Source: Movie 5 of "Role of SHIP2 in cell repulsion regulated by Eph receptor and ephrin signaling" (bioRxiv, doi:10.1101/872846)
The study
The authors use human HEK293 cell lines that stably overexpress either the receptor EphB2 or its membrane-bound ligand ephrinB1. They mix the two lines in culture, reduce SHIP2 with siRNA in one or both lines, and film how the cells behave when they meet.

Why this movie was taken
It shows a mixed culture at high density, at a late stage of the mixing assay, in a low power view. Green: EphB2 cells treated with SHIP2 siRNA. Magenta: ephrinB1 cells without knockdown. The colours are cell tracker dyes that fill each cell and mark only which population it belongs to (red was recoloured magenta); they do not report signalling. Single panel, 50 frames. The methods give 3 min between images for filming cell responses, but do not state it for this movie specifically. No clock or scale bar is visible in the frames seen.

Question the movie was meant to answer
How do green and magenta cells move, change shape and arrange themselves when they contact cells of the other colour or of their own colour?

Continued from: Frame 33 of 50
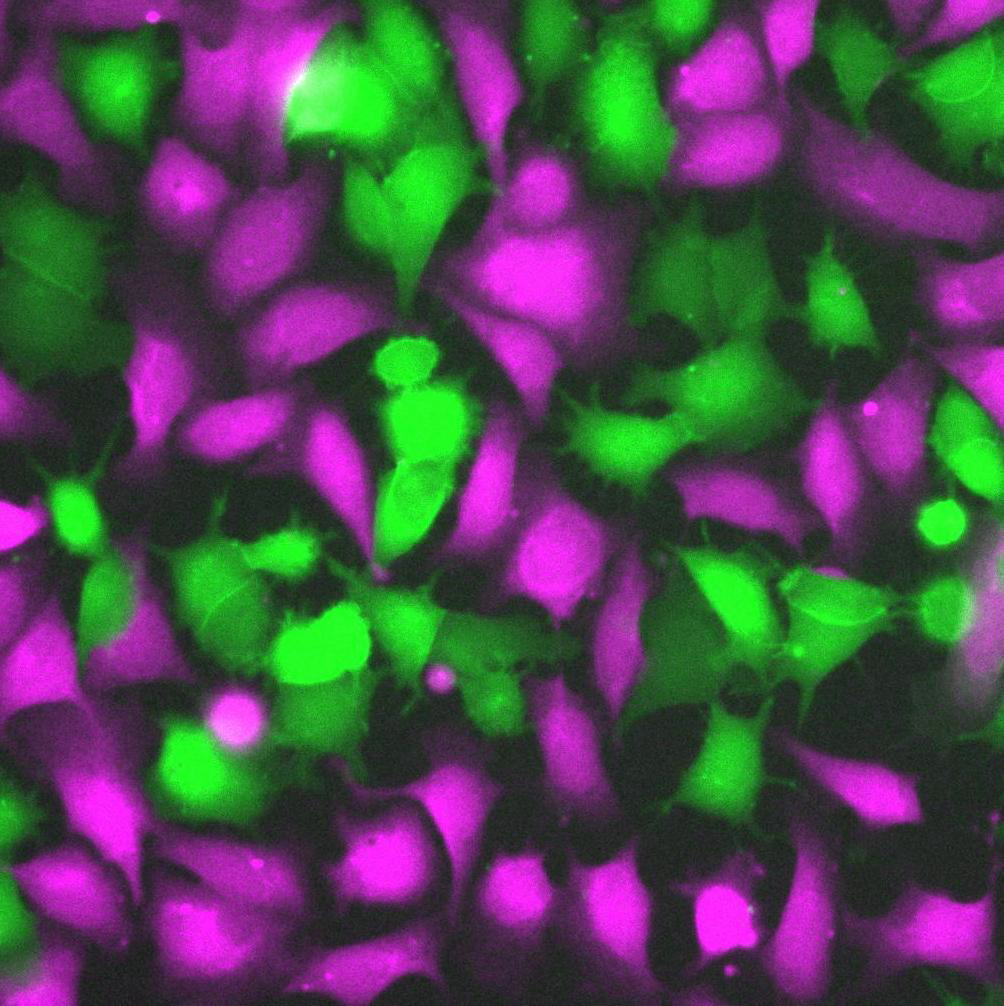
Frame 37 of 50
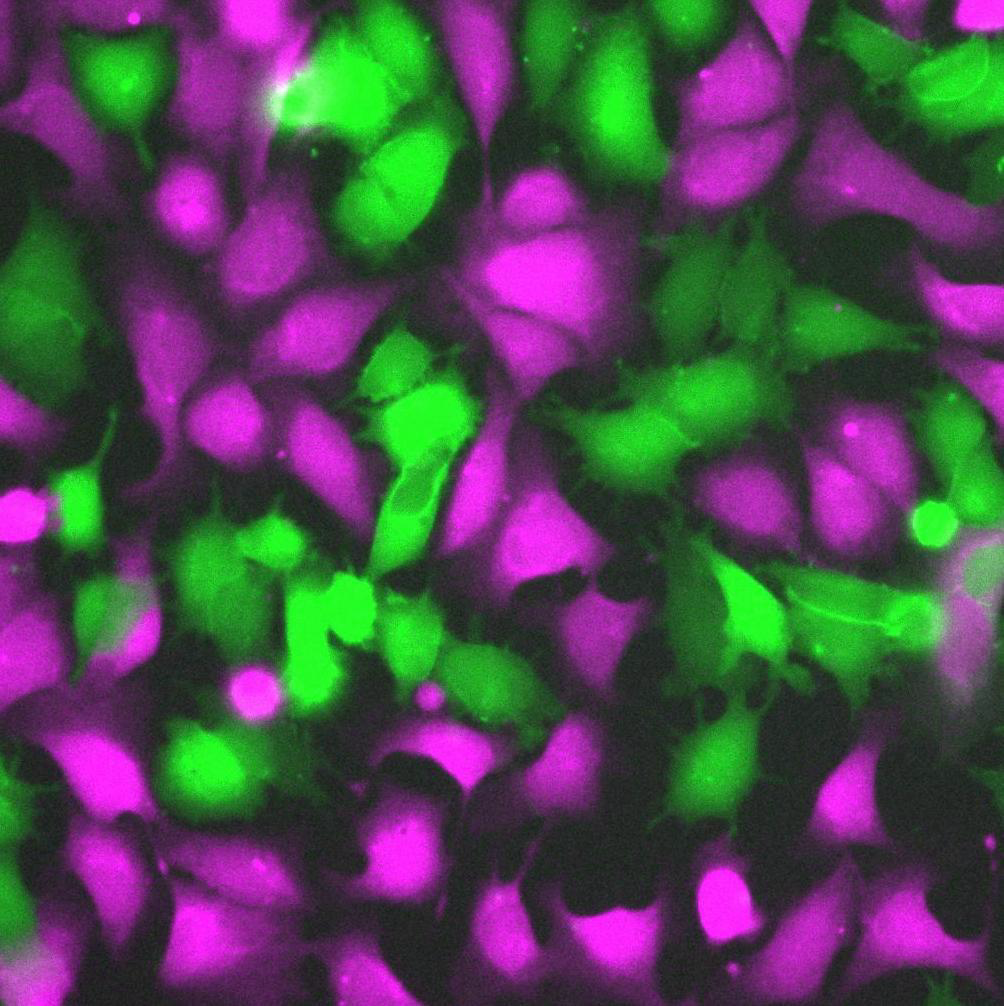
An ephrinB1 cell is repelled on meeting an EphB2 cell that does not withdraw, while EphB2 cells elsewhere join each other. The ephrinB1 cell crossing open space brings its thin front against the EphB2 cell at frames 34 to 36, where a fine EphB2 process also reaches it. By frame 37 that front has collapsed and the ephrinB1 cell points elsewhere, but the EphB2 cell keeps its spread area and position. This one-sided response is what lowered forward repulsion with intact repulsion of the ephrinB1 cell would give, though one encounter cannot establish it.

In the central-southern group, a bilobed EphB2 mass opens into two cells. An ephrinB1 process beside the flat EphB2 cell below withdraws, leaving a fragment; only later, by frame 36, does that EphB2 cell round up against an EphB2 neighbour, so this contact did not trigger an immediate collapse. To the north, a long EphB2 tail wedged between ephrinB1 cells holds through frame 36, then recoils within one frame, probably because adhesion failed under tension.

To the east, a spiky EphB2 cell spreads onto flat EphB2 neighbours, nearby ephrinB1 cells pack together, and the tethered EphB2 oval comes up against the joined EphB2 cells.

The southwestern overlap has now come apart, its rounded ephrinB1 cell moving on to the central-southern EphB2 cells, whereas the western overlap persists.

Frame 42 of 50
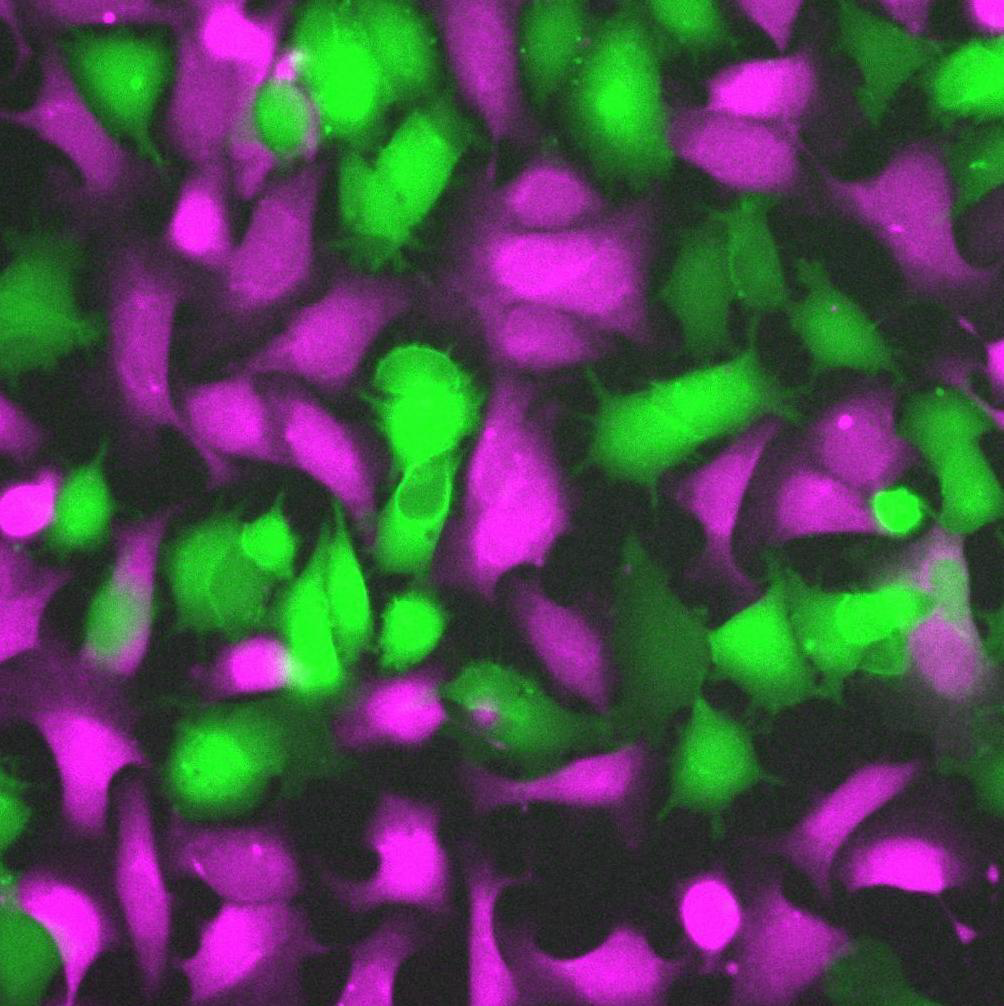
Like cells of both populations are now packing together, but some EphB2 contacts loosen and unlike overlaps still form. At the centre, the upper EphB2 cell spreads over its EphB2 neighbour by frame 39, while two adjacent ephrinB1 cells close up into a broad mass; the dye cannot separate stacking from tight apposition.

To the east, the spiky EphB2 cell slides off the flattest one, withdrawing its long process by frame 41 until a narrow contact remains. Its other EphB2 neighbours contract into a thicker group. A nearby EphB2 spindle rounds up by frame 40, then spreads again, so actomyosin contraction probably still alternates with protrusion.

In the central-southern group, an EphB2 edge spreads toward a small ephrinB1 body, which lies within that cell's outline by frame 42. To the north, a rounded EphB2 body leaves its EphB2 cluster and becomes rimmed by ephrinB1 dye. Uptake is plausible in both places, but stacking is not excluded.

The western overlap persists. The rounded ephrinB1 cell that left its southwestern partner elongates and comes to overlap the end of a central-southern EphB2 spindle at frame 42, so leaving one EphB2 cell has only brought it to another.

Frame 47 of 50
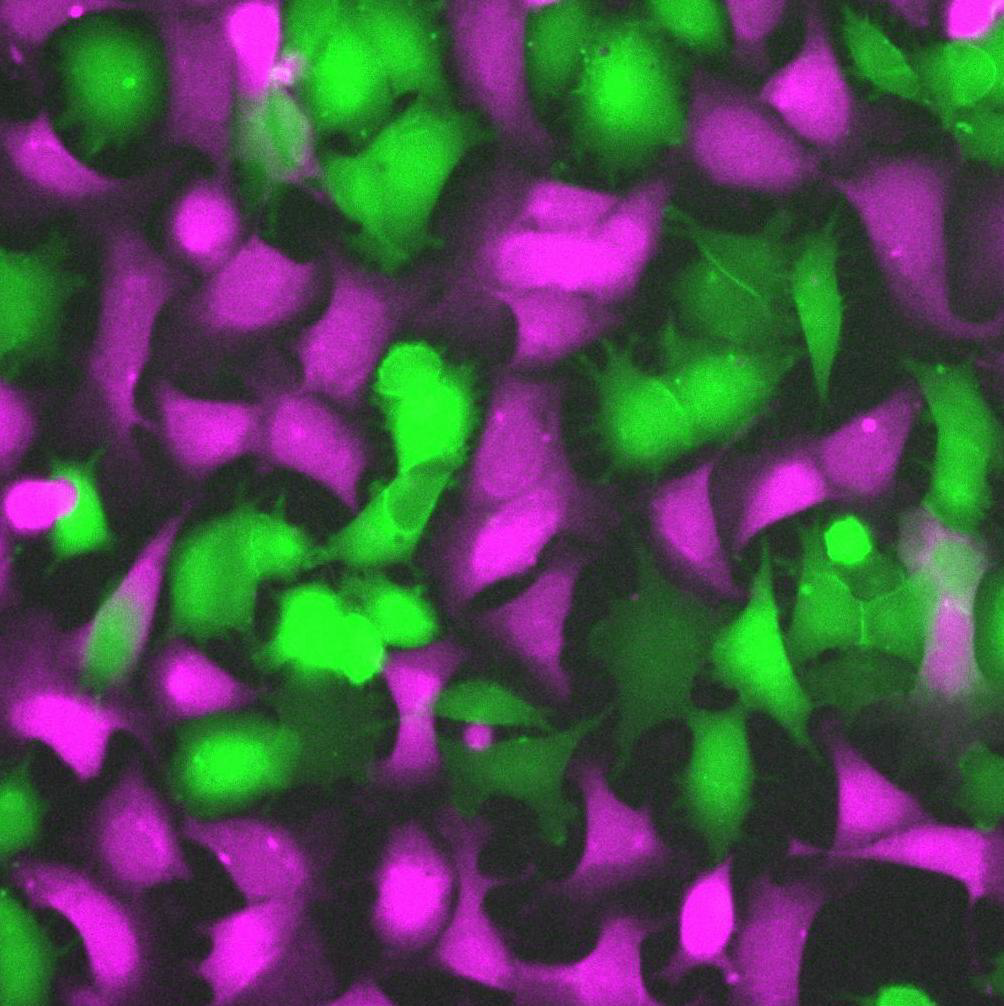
In the central-southern group, the EphB2 cells are breaking an unlike contact and then compacting with each other. The overlapping ephrinB1 cell comes free at frame 43, rounds by frame 44 and then extends a new tip. The two EphB2 spindles stay elongated until frame 45, then collapse together within one frame, so their rounding does not immediately follow that contact; actomyosin contraction with sudden adhesion loss is the likely cause. Just below, a thin EphB2 cell spreads into the cleared space, while the ephrinB1 cell beside it pinches into a narrow waist, perhaps by local retraction or squeezing.

To the north, the EphB2 body rimmed by ephrinB1 dye flattens and spreads processes past the rim, so I now favour stacking over uptake there. The small ephrinB1 body instead stays at the border of two EphB2 cells.

Eastern EphB2 cells re-spread along shared borders that show as bright seams, but one leaves its neighbours as a spindle. At the western edge an ephrinB1 cell slides onto an EphB2 cell, and the western overlap nearby persists: unlike contacts can be long-lived while EphB2 cells hold together.

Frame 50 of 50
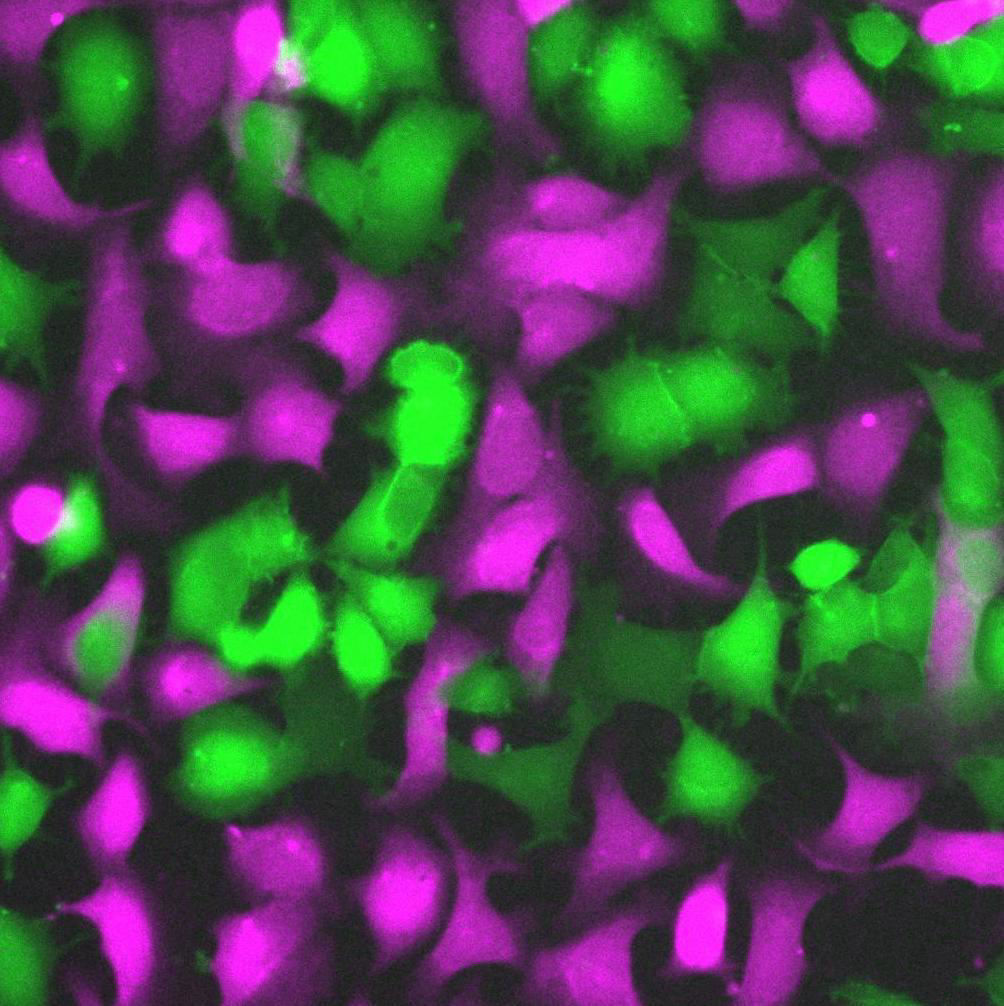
The EphB2 cells that had collapsed together in the central-southern group now re-extend and part, so tight compaction among like cells can be temporary. They loosen at frame 49 and separate by frame 50, one as an oval and the other bent toward a western ephrinB1 cell, probably as protrusion resumes after contraction. Other like contacts hold: the central EphB2 column stays joined, and eastern EphB2 neighbours keep their bright seams.

Just below, the waisted ephrinB1 cell smooths into a long body, showing that the constriction was reversible. The EphB2 spindle beside it shortens, leaving the small ephrinB1 body in the gap between EphB2 cells, which weakens uptake there.

To the east, the EphB2 spindle broadens and returns to its flat EphB2 neighbours, while an ephrinB1 cell contracts into a crescent. At the western edge, the overlapping ephrinB1 cell rounds and slides mostly off its EphB2 partner, but the other western overlap persists.

The populations end interspersed but more grouped than they began: EphB2 patches in the last ten frames average about 1.8 times their area in the first ten, and the share of ephrinB1 outline next to EphB2 cells has fallen by more than a quarter. SHIP2-depleted EphB2 cells can still retract, but their lasting mutual contact is the clearer trend.

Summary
EphB2 on one cell binds ephrinB1 on its neighbour. In earlier work this drives actin contraction and withdrawal, and strong repulsion between unlike cells, with weaker repulsion between like cells, sorts the populations (PMC5550979). Here receptor-side SHIP2 is depleted. Cells of both populations still contract, retract and spread again, but EphB2 cells increasingly hold together. The run lasts about 2.5 hours if frames are 3 minutes apart.

In frames 6–11 the central cells unstack and tighten into like groups. By frame 14 two EphB2 neighbours compact into one mass, then re-spread together along a shared seam. In two encounters (frames 18–22 and 34–37) an ephrinB1 cell recoils after meeting an EphB2 cell that stays spread. In frames 26–29 a trapped ephrinB1 process withdraws and its EphB2 neighbours meet. Rapid collapses, as at frames 45–46, alternate with slower spreading, probably as actomyosin tension outlasts adhesion and protrusion then resumes.

Mean EphB2 patch area rises about 1.8-fold, mostly before frame 30, then levels off. Unlike overlaps last long in places: one at the western side persists from frame 29 to 50. The populations end interspersed.

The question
At unlike contacts, ephrinB1 cells repeatedly pull in processes and move off (frames 18–22, 26–29, 34–37). EphB2 cells sometimes collapse there too (frames 9–11), but often stay spread, overlap or linger. Among their own kind, EphB2 cells gather into patches whose contacts mostly loosen only locally (frames 33 and 50); the central column stays joined from about frame 13 to 50. This is aggregation into small, interspersed clusters rather than large domains.

The study's companion movie without knockdown, also late and low power, gives a partial comparison. There EphB2 cells already form broad sheets, and two to four times less of their outline lies next to ephrinB1 cells, depending on the threshold. In the earlier low-density work, EphB2–ephrinB1 contacts averaged 25 minutes with collapse after 84% (PMC5550979); the western overlap would last about an hour at 3 minutes per frame. Together these fit weaker forward repulsion, retained repulsion of ephrinB1 cells and more EphB2 aggregation after SHIP2 loss. They do not prove it: there is one field per condition, cell proportions and starting arrangement differ, a lone EphB2 cell also stays among ephrinB1 cells in the control, and the dyes do not report signalling.

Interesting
1. An EphB2 body lies within an ephrinB1 outline at the western side (frames 37 and 50), with similar profiles east and north. This could mean stacking, wrapping or uptake. I favour stacking with low confidence, since the northern cell later spread beyond its rim. Confocal z-stacks with membrane and lysosome markers would test it.

2. Many ephrinB1 cells form smooth concave edges around rounded gaps, especially at frames 37 and 50, while EphB2 edges are often spiky. The same contrast appears in the movie without knockdown, so it probably does not come from SHIP2 loss. Contractile arcs between adhesions are possible, as are undyed cells filling the gaps. Phase contrast with F-actin and myosin markers would help.

3. EphB2 neighbours develop bright seams where they meet (frames 29, 37 and 50), and seamed neighbours often stay together. Fainter seams appear without knockdown. These may be overlapping or thickened edges, possibly stabilised by N-cadherin, which restrains repulsion between like cells in this system (PMC5550979). I am moderately sure of overlap and unsure about adhesion. Cadherin imaging and blocking, with and without SHIP2 siRNA, would test this.

